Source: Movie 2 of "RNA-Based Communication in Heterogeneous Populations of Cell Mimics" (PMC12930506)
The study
The authors build non-living cell mimics, porous polymer shells about 60-80 µm across holding DNA in a clay hydrogel, and immerse them in an E. coli cell-free transcription-translation mix. They ask whether small RNAs made in "sender" mimics can act as signals to "receiver" mimics. Receivers carry an AND-gate reporter designed to need two RNAs: STAR (for transcription) and trigger (for translation).

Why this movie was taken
It is a selected time-lapse of a sample with both sender types and receivers, settled at random positions in one droplet under a cover glass at 29 °C. Brightfield is merged with fluorescence. Per the movie legend, STAR sender shells are red and trigger sender shells magenta (a related figure legend swaps these colours); receiver shells are unstained. Green is the reporter TetR-sfGFP; receivers also hold a tetO DNA array intended to capture it. Single panel, stitched tiles; one frame per 15 min, clock 0 to 285 min. No scale bar.

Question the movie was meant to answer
Does reporter fluorescence change in individual receivers over time, and does this relate to their position among the senders?

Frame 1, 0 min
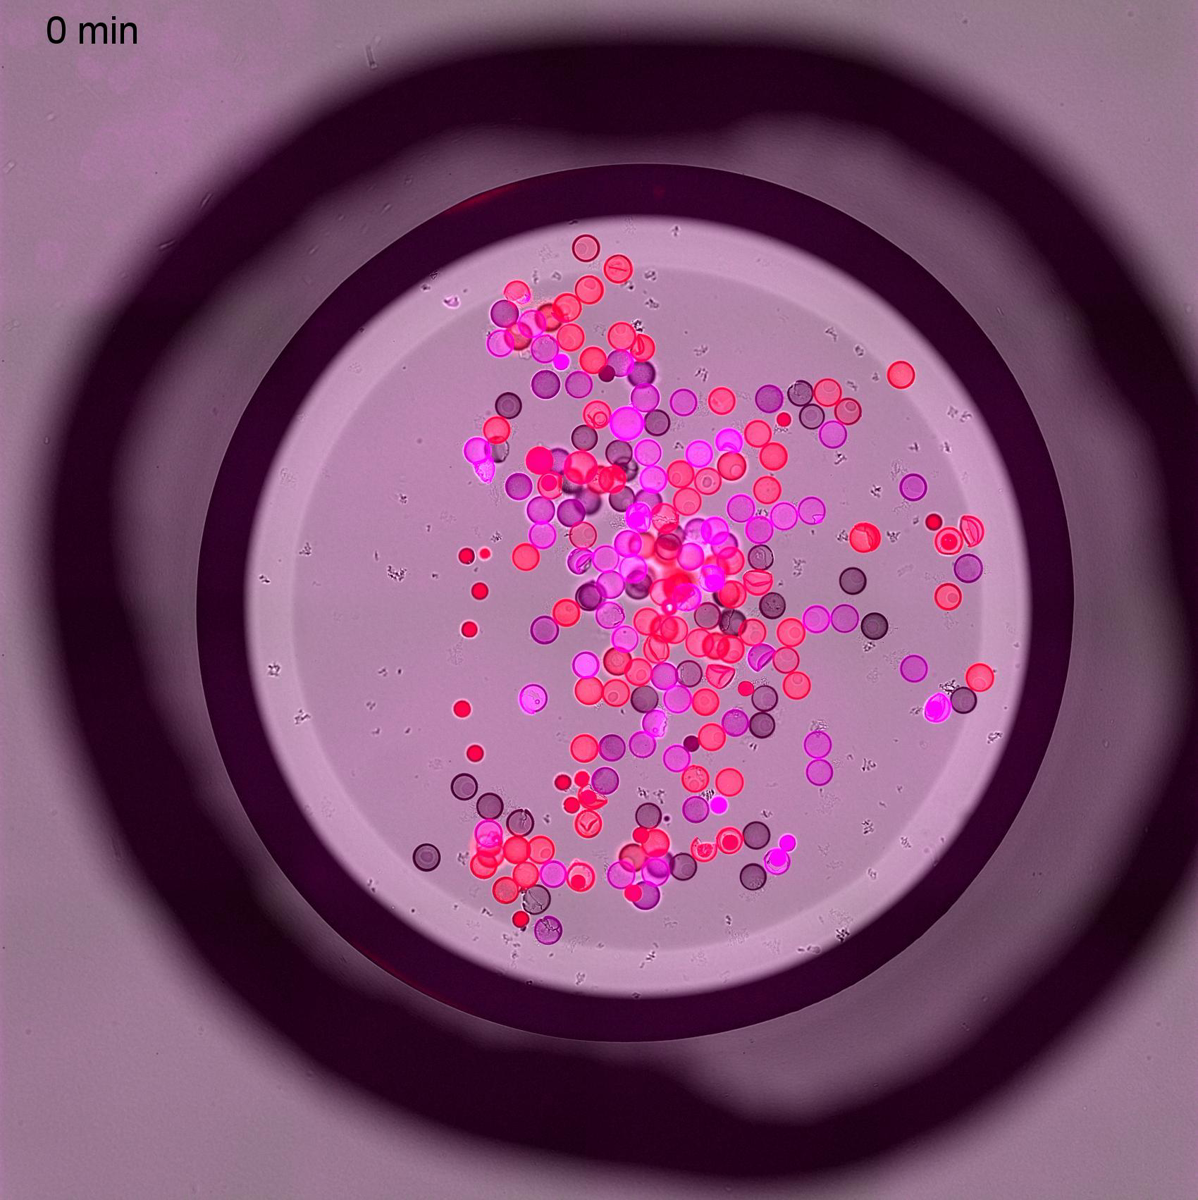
The droplet holds non-living cell mimics sharing one bath of *E. coli* transcription-translation extract. Each porous shell keeps its DNA in a clay hydrogel while polymerases, ribosomes and small RNAs can pass through. Sender mimics should transcribe either STAR or trigger RNA and leak it into the bath. In a receiver, STAR normally stops a terminator hairpin from forming, so that transcription runs on into the reporter gene. Trigger then opens a hairpin in the mRNA that blocks ribosome access. Only with both should TetR-sfGFP be made, and the tetO array should hold it inside the receiver, although TetR-sfGFP could also escape and bind in neighbouring receivers. RNA spreading from senders is probably diluted and degraded, so a receiver's distance from both sender types could matter; the movie tests this.

At 0 min the receivers appear off, with no reporter signal visible above background. This fits a system in which RNA, protein and mature fluorophore have yet to build up, though weak leak could be hidden in the merge. The two stained sender populations are intermixed and piled up in the droplet's middle. The unstained, grey receivers lie within this crowd, in smaller clusters, and at its sparse margins, giving a natural range of sender neighbourhoods. Some weakly stained shells are hard to assign.

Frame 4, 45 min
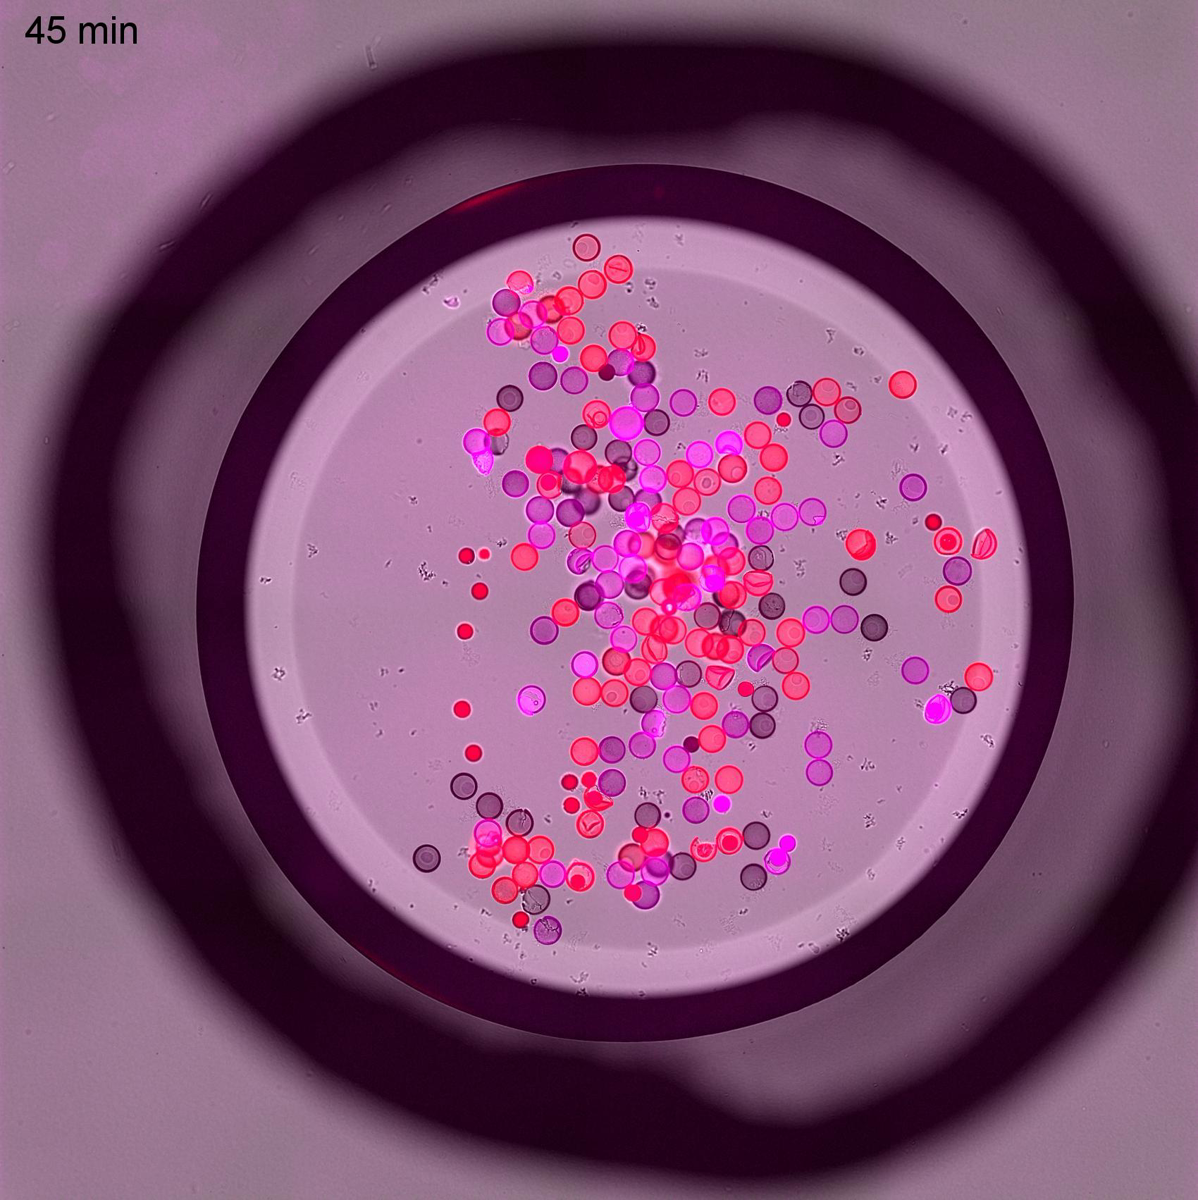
Nearly all receivers are still in their lag phase: through 45 min none shows clear reporter signal, whether packed among senders or isolated at the margins. The one probable exception is a receiver in the densest part of the central pile, which gains a first trace at 45 min, too faint to be sure of from this frame alone. The general silence does not show that senders are idle, because neither RNA is labelled.

Diffusion alone probably does not explain the delay between neighbours, since an RNA this small should cross a few shell widths within minutes. More likely, STAR and trigger must first build up against degradation and dilution. STAR must also catch each nascent transcript before the terminator folds, and the resulting mRNA must then be opened by trigger and translated. TetR-sfGFP must then fold, mature and accumulate enough to be seen. The dark receivers also argue against a strong leak from the gate so far.

Some loosely settled mimics at the edges drift by up to about half a shell width, while the central pile holds together, so sender neighbourhoods remain largely intact for comparing position with later output.

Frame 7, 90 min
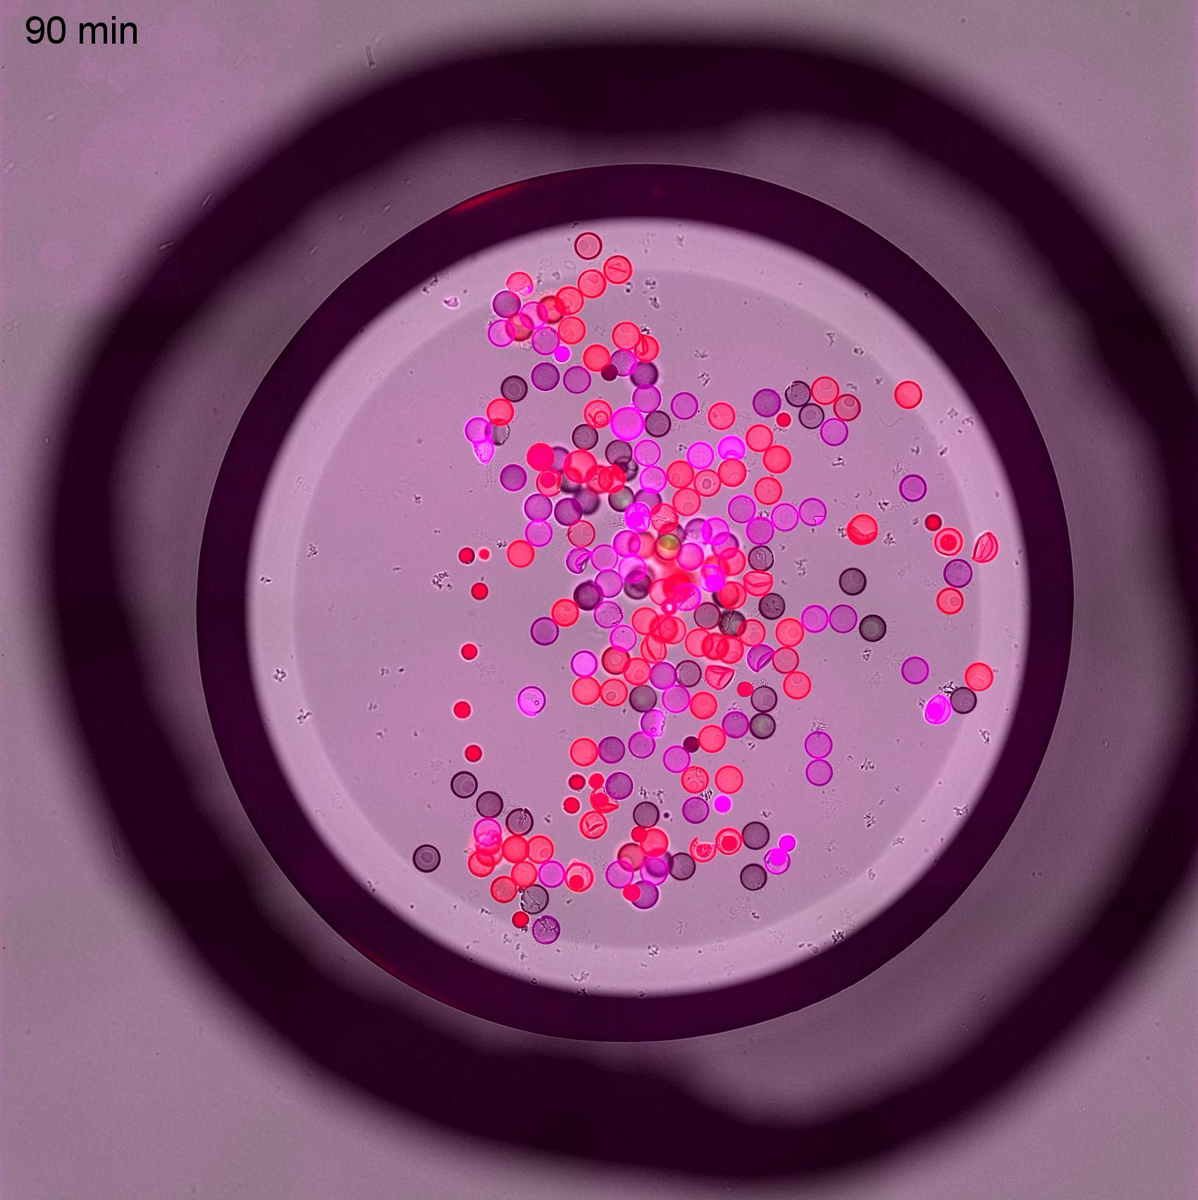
The AND gate is now opening in a few receivers, ending the lag. The first clear TetR-sfGFP appears in a receiver within the densest part of the central sender pile: it is faintly detectable by about 60 min, clearer by 75 and brightest at 90. By 90 min several other receivers in and below the crowd show a weak reporter tint, while most, including the cluster at the lower-left margin, stay dark.

The steady rise in the same shell suggests that STAR and trigger have both reached working levels there, and that new protein is being made and held, probably by the tetO array. An early start amid both sender types fits high local RNA, but overlapping shells there mix their signals, so its brightness cannot be compared fairly. One receiver on the sparser right side, beside two trigger-type senders, also seems faintly tinted, so proximity may not be the whole explanation; gate leak or captured protein from elsewhere remains possible.

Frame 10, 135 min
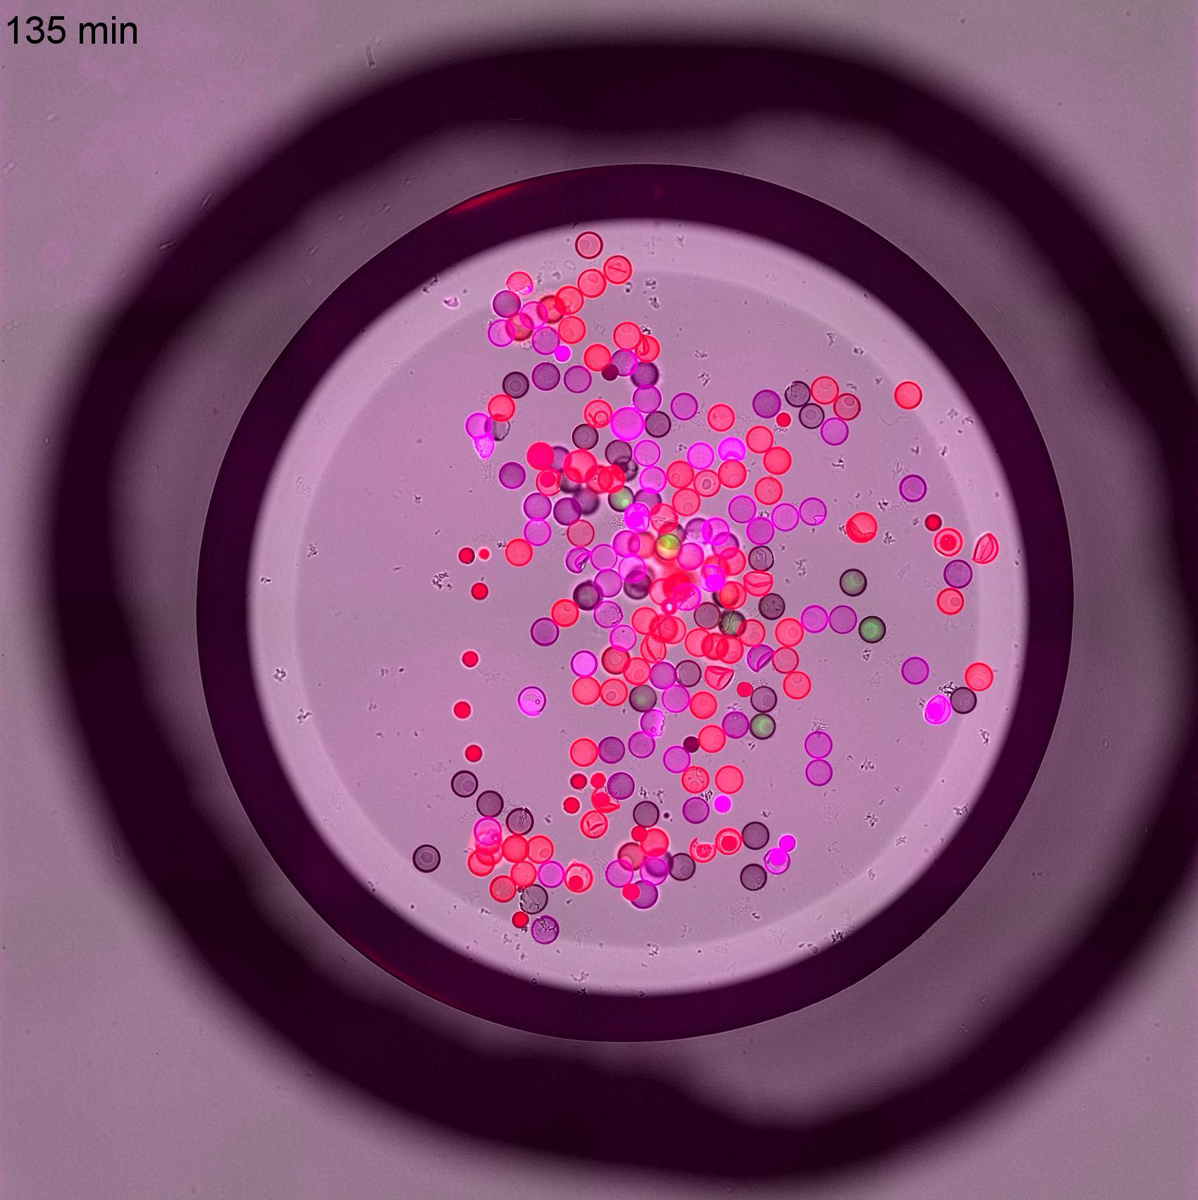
Reporter production is spreading to more receivers and strengthening in those already on, so more gates have passed threshold. TetR-sfGFP rises gradually in the central-pile receiver, in another at the pile's upper-left edge, and in one just below the crowd. Slower receivers at the crowd's left edge, right edge and lower part are now weakly but steadily on as well. The isolated receiver beside two trigger-type senders brightens steadily from 90 to 135 min, confirming its earlier faint tint, and its neighbour turns on from about 105 min.

The first of this pair is about three shell widths from a STAR-type sender, so STAR probably works over that distance. Its slower neighbour has a STAR-type sender only about two widths away, so being closer to STAR did not make it earlier. Several receivers in the crowd's upper part and right side remain nearly dark, as do those at the lower-left margin and in the upper-right cluster. A freely diffusing RNA should form a smooth gradient, so such sharp differences between neighbours suggest that receivers also differ in DNA load, gel or permeability; in earlier mimics of this kind, brightness varied probably through uneven DNA capture (PMC6261949). Leak or captured protein could contribute. Around the isolated pair the signal stays within the shells with no visible halo, consistent with tetO retention.

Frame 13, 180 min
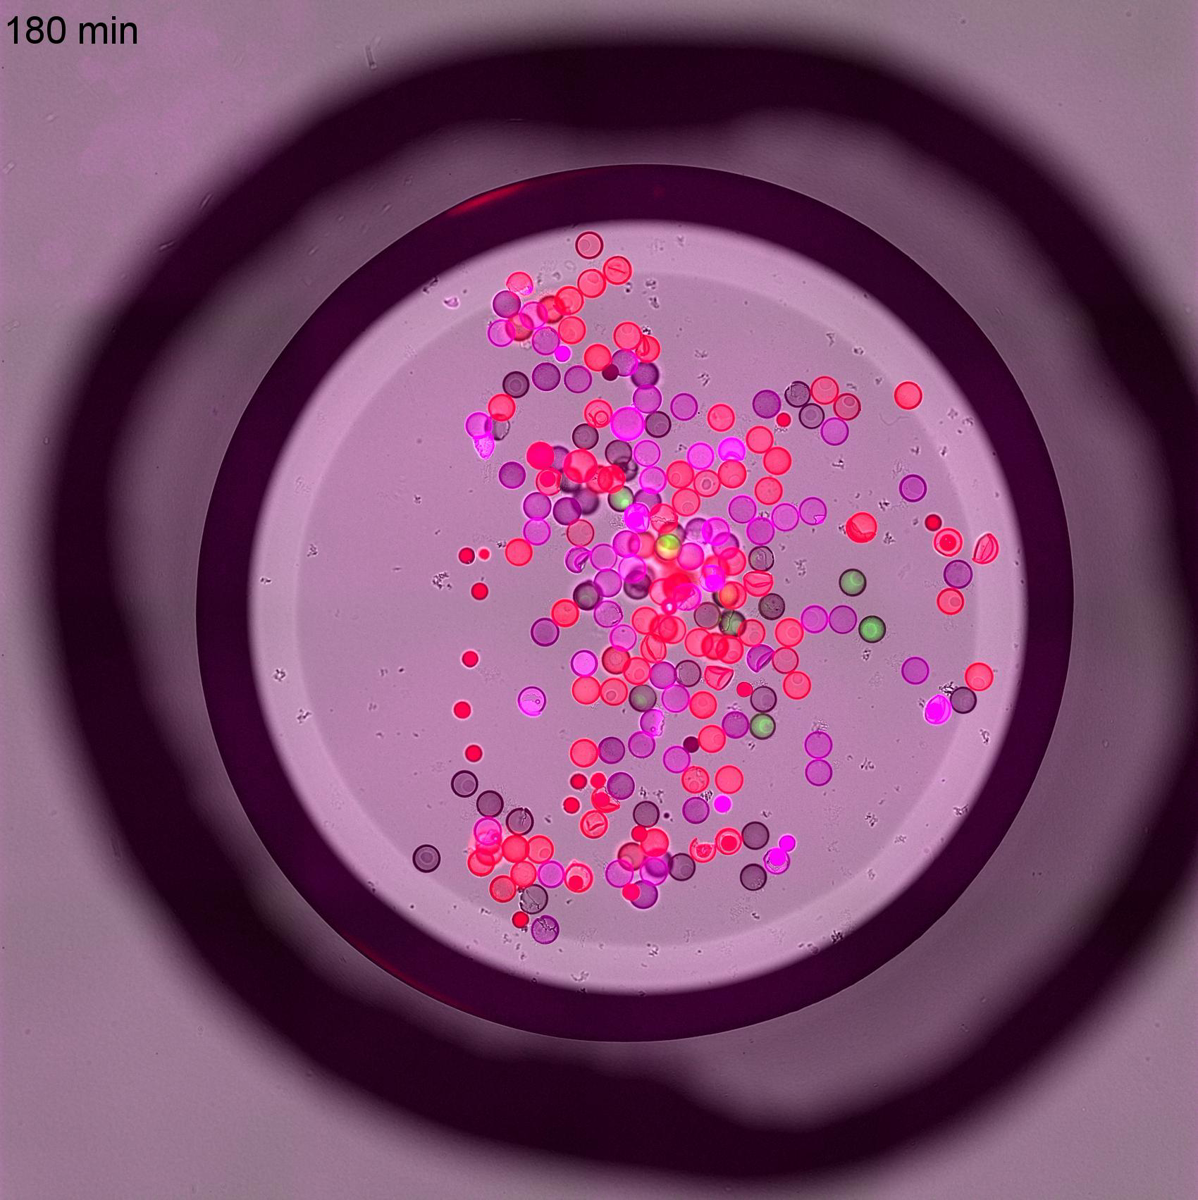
The gate is now mainly adding output in receivers that were already on, and no clear new ones join them. TetR-sfGFP keeps rising in the isolated right-hand pair, in the receiver at the pile's upper-left edge and in the one just below the crowd, but the gain over these 45 min is only about half that of the previous 45. Slower receivers at the crowd's left and right edges also strengthen. The extract therefore probably still has energy and building blocks at 3 h. Because sfGFP is stable, the signal sums past synthesis, so the smaller gains suggest that net accumulation is slowing in the early responders.

In the pair, the receiver next to the trigger-type sender stays ahead of its neighbour, as a local trigger supply would predict. However, proximity alone does not explain output: at the crowd's right edge one receiver is plainly on while the receiver touching it, with much the same senders around it, stays nearly dark. That darkness also argues against much sharing of TetR-sfGFP through the bath so far, since working tetO arrays should capture it. Receivers with little intact DNA would escape that argument, being unable to make or capture the reporter.

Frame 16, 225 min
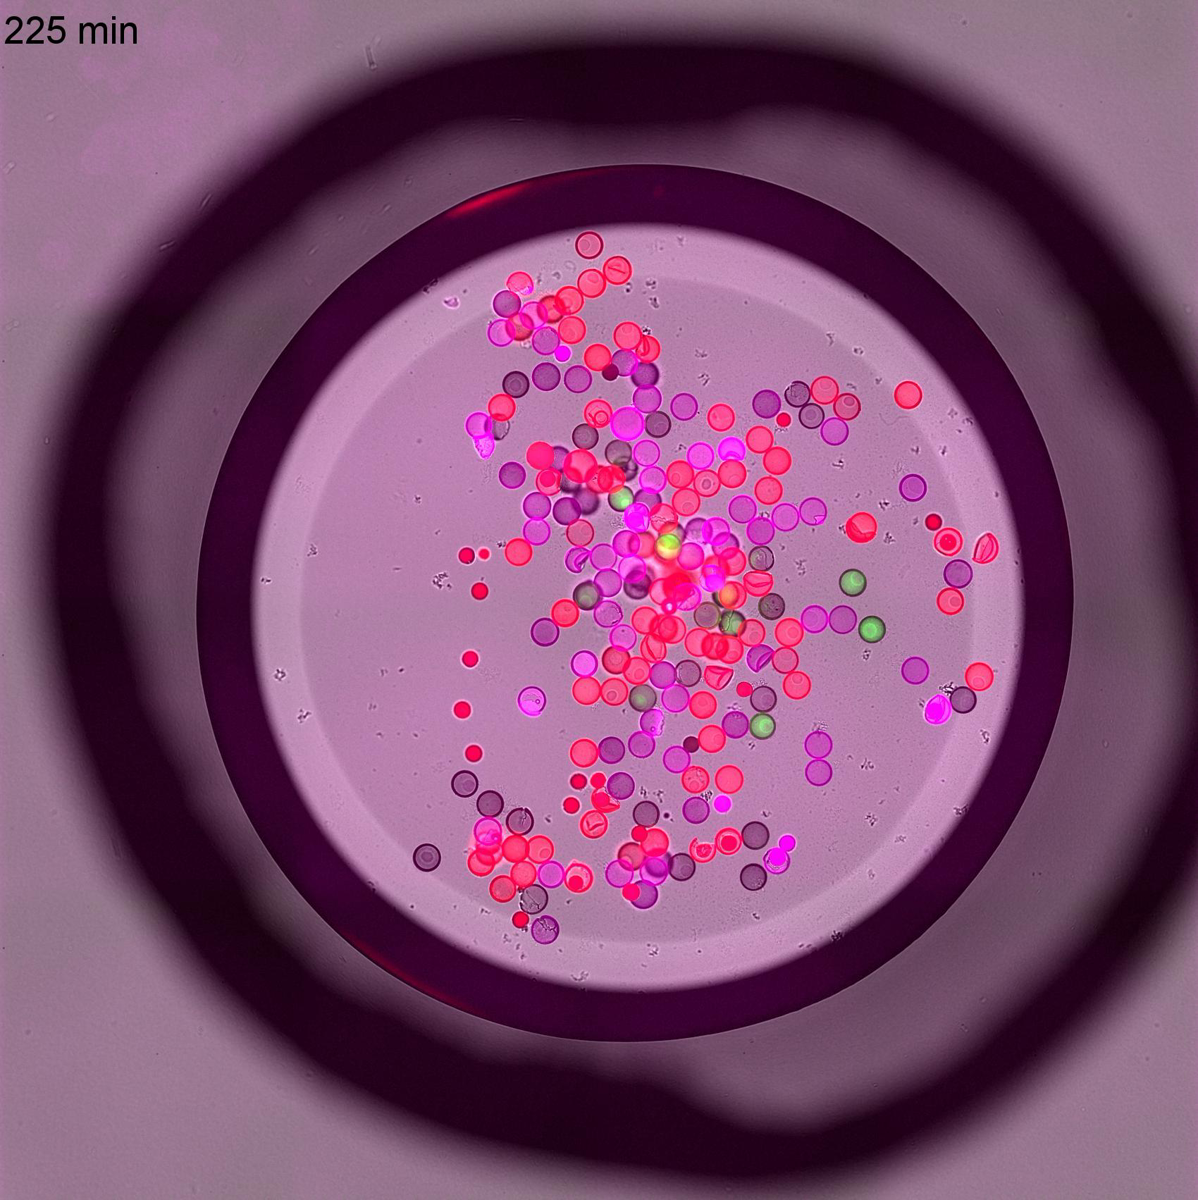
Receivers that were already on keep accumulating TetR-sfGFP, and late in this interval a second group begins to respond. The isolated right-hand pair, the receiver at the pile's upper-left edge and the one just below the crowd gain about as much as in the previous 45 min, while the slower receivers at the crowd's left edge, right edge and lower part now gain faster than before. sfGFP usually matures within minutes, so the continued rise probably means that translation is still running, although capture of free protein could add to it.

From about 210 min, receivers in the crowd's upper part and the long-dark ones on its right side become faintly tinted. They sit within a shell width or two of bright receivers. Slow local RNA supply or low DNA load could explain their lateness, as could TetR-sfGFP or its mRNA arriving from those neighbours: in earlier mimics of this kind, close neighbours exchanged their protein products (PMC6261949).

Receivers at the lower-left margin and in the upper-right cluster still show no clear signal, although some have senders beside them. Being near the central crowd therefore seems to help, but the bright isolated pair shows that being inside it is not required.

